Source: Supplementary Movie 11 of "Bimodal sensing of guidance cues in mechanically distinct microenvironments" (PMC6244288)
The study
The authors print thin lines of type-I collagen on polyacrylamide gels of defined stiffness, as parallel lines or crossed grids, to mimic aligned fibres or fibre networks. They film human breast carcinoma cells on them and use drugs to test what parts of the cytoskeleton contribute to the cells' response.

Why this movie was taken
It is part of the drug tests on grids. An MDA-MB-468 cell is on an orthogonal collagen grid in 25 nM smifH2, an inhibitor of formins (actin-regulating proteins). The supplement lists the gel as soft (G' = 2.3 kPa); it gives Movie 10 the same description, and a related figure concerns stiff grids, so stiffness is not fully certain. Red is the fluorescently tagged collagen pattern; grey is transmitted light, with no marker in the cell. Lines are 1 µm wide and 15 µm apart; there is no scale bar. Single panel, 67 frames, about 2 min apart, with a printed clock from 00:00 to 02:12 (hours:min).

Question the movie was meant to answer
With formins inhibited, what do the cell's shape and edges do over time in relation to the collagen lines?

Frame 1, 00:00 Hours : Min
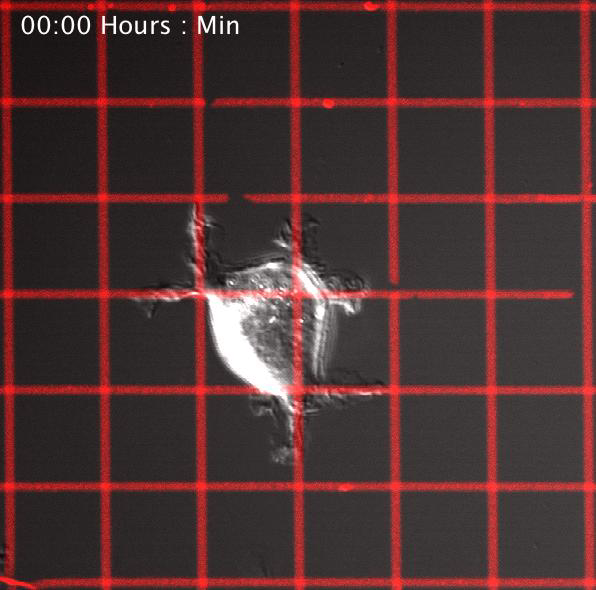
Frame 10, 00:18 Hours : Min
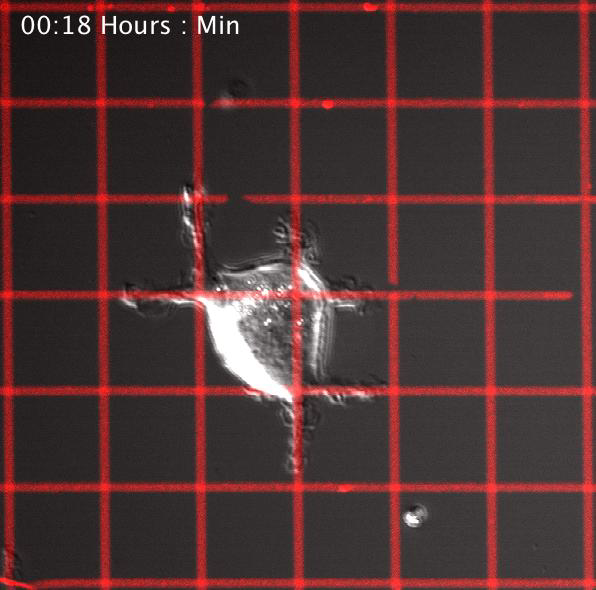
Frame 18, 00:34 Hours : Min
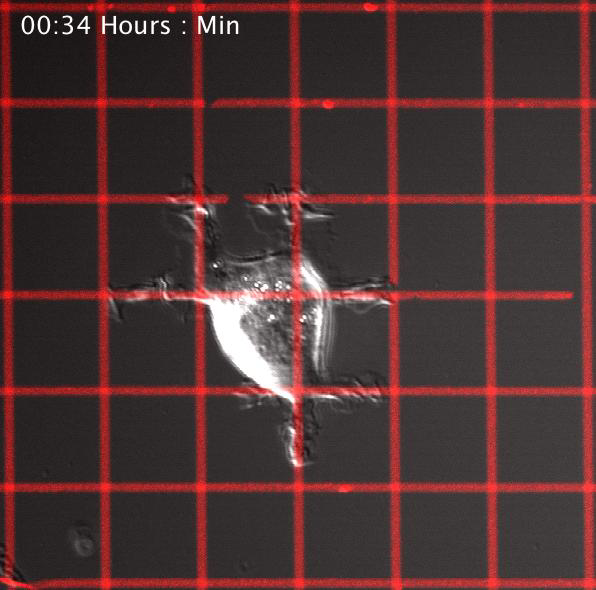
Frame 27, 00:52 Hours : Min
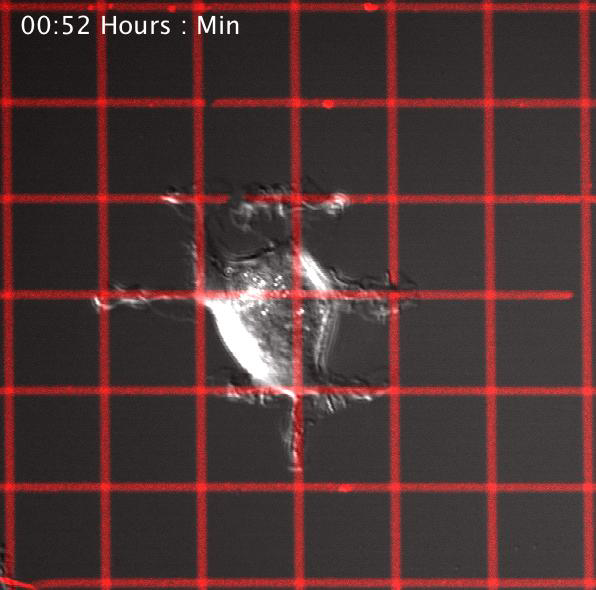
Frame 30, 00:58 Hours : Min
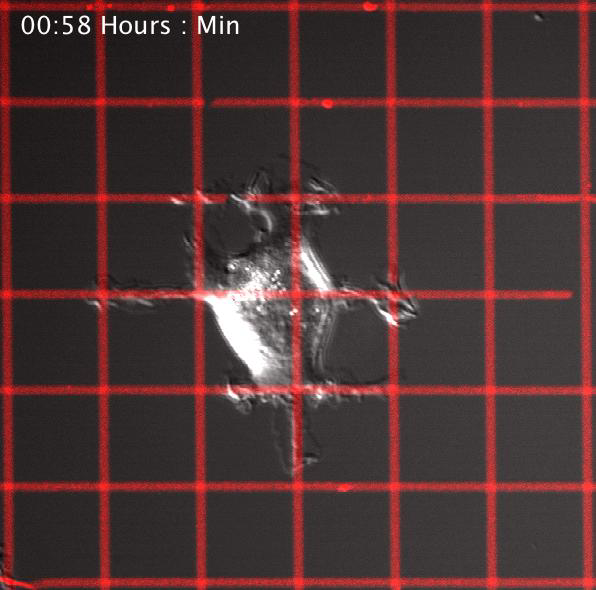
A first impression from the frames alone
Crossings may latch arms: the only long arm that never reached its crossing is the one that collapses. Seen: the two upper arms, the two side arms and the lower side arm all reach the next crossing by about 00:08 to 00:52, and each keeps some hold there for most of the remaining time. The lowest arm comes within about 1 µm of its crossing by 00:12, never clearly takes it, and shortens to a stub by 01:28. The left upper arm fits the same pattern: its shaft peels from 01:22, but its tip still holds at the crossing at 01:44. Established: integrin adhesions strengthen with ligand area and load. Inference: a crossing offers collagen in two directions, so a tip can resist pull from more angles than one on a single 1 µm line. The notes describe each arm but do not connect persistence with crossing capture. Caveats: this is one cell, and a short process beside the lower corner persists without reaching its crossing.

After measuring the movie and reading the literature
Grid crossings do not reliably lock cell arms
In this film the one long arm that never got past its collagen crossing did shrink, but in a second cell given the same drug two of four arms that had held their crossings for about an hour or more also let go, so reaching a crossing does not reliably hold an arm in place.

The decisive test, arm survival against tip-to-crossing distance in many cells matched for arm age and length, cannot be run on these films. What they can test is whether crossings hold arms as a strong rule, and that came out against it.

A carcinoma cell on a collagen grid puts arms out along the lines. The first reader noticed that the one long arm that never took its crossing was the one that collapsed. That event is real. The lowest arm hovers just short of its crossing for about 75 minutes, touching its near edge twice, then thins to a shaft with an end bead and shortens by about 10 µm around frames 38-47. The image is stable. Counted simply, in this cell 1 of 1 long arm that never passed its crossing collapsed fully, and 0 of 5 that did.

The contrast is softer than described. The lower side arm spent about an hour at or short of its crossing before passing it, and later drew back for a few minutes, leaving a fixed dot there. The left upper arm had passed its crossing, yet its shaft peeled, leaving a tethered tip. A short lower-left process stayed on plain line throughout.

The sister film with the same drug goes against the rule. In Movie 10, 2 of 4 crossing-held arms collapsed. The upper arm was past its crossing with side branches for just over an hour, creeping back slowly, then fell away within about five frames. The left arm held until about frame 44 and was gone by frame 48. The lower arm ran past its crossing onto plain line and survived. In Movie 5, under blebbistatin, an arm branched at two crossings also retracted. So in these two cells a crossing was not enough to keep an arm.

The best reading is ordinary turnover of weakly attached arms. The source paper's own fixed smifH2 cell on a grid has arms branching at crossings but diffuse paxillin without a tip peak, its text reports reduced focal adhesions, and it plots unstable oscillating protrusions on grids under other conditions. A pull from the rising cell body may contribute, but the rise is gradual and the centroid noisy, so this is inference.

The nearest paper opened, PMC5662575, shows a protrusion splitting at a crossing fibre and its branch persisting. A weak hold at crossings is neither shown nor excluded. Little is left as new.

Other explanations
1. Crossings latch arms as a strong rule: about 5%. For: the main-movie contrast above. Against: 2 of 4 crossing-held arms lost in Movie 10, one in Movie 5, a plain-line process that lasts the whole main movie.
2. A weak statistical bias toward longer hold at crossings: about 15%. For: tips linger, branch and leave residue or tethers at crossings, and the two Movie 10 arms held for roughly an hour or more. Against: arms of this length end near crossings by geometry. Untested: needs age- and length-matched arms in many cells.
3. The lowest arm is pulled off because the cell body moves up (tug between arms): about 10% as the main cause; it can also act together with turnover. For: the upper cell edge climbs from about y 260 to 225; the left upper shaft peels in the same minutes; in Movie 10 the body moves away from the upper arm just before it collapses. Against: the climb is gradual, runs before and after the collapse, and the body centroid scatters by about 10 px or more between frames, so timing does not single out the collapse.
4. Imaging artefact: under 1%.

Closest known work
Nearest: PMC5662575 (opened). HT-1080 cells on aligned fibres: protrusion persistence follows adhesion lifetime; one protrusion meeting a crossing fibre split and the side branch persisted to the end of the movie; with myosin inhibited, persistence tracks the ease of forming closely spaced adhesions. Same: fibre-guided protrusions branching at a crossing. Differs: other cells and matrix, no comparison of crossing and mid-line retraction.
PMC6481732 (opened): fibronectin line patterns; on non-aligned ECM protrusions of one cell extend, pause or retract concurrently. Differs: no crossing-capture analysis in the passages read.
PMC6244288 (source, opened): unstable oscillating protrusions and diffuse paxillin in low-traction cells.
PMC4167701 (not opened; abstract only): filopodial adhesions mature with nearby lamellipodium cycles.
Left as new: only a small negative point, that arms at crossings can collapse in one smifH2 cell and one blebbistatin cell.

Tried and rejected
Threshold tip tracking: collagen lines raise texture in the decoded video, so values within about 1 µm of a crossing are unreliable; thin or peeled shafts break the trace (for example Movie 10 left arm from frame 25, and its lower arm merges with the next line). Read together with kymographs and direct views. Body centroid too noisy to time the body shift against the collapse. A hazard comparison was dropped for too few arms. Movies 3 and 12 not counted. Five of seven searches returned results that were scanned only as titles and openings; none tested arm lifetime against crossing capture, but the search matches only titles and abstracts.

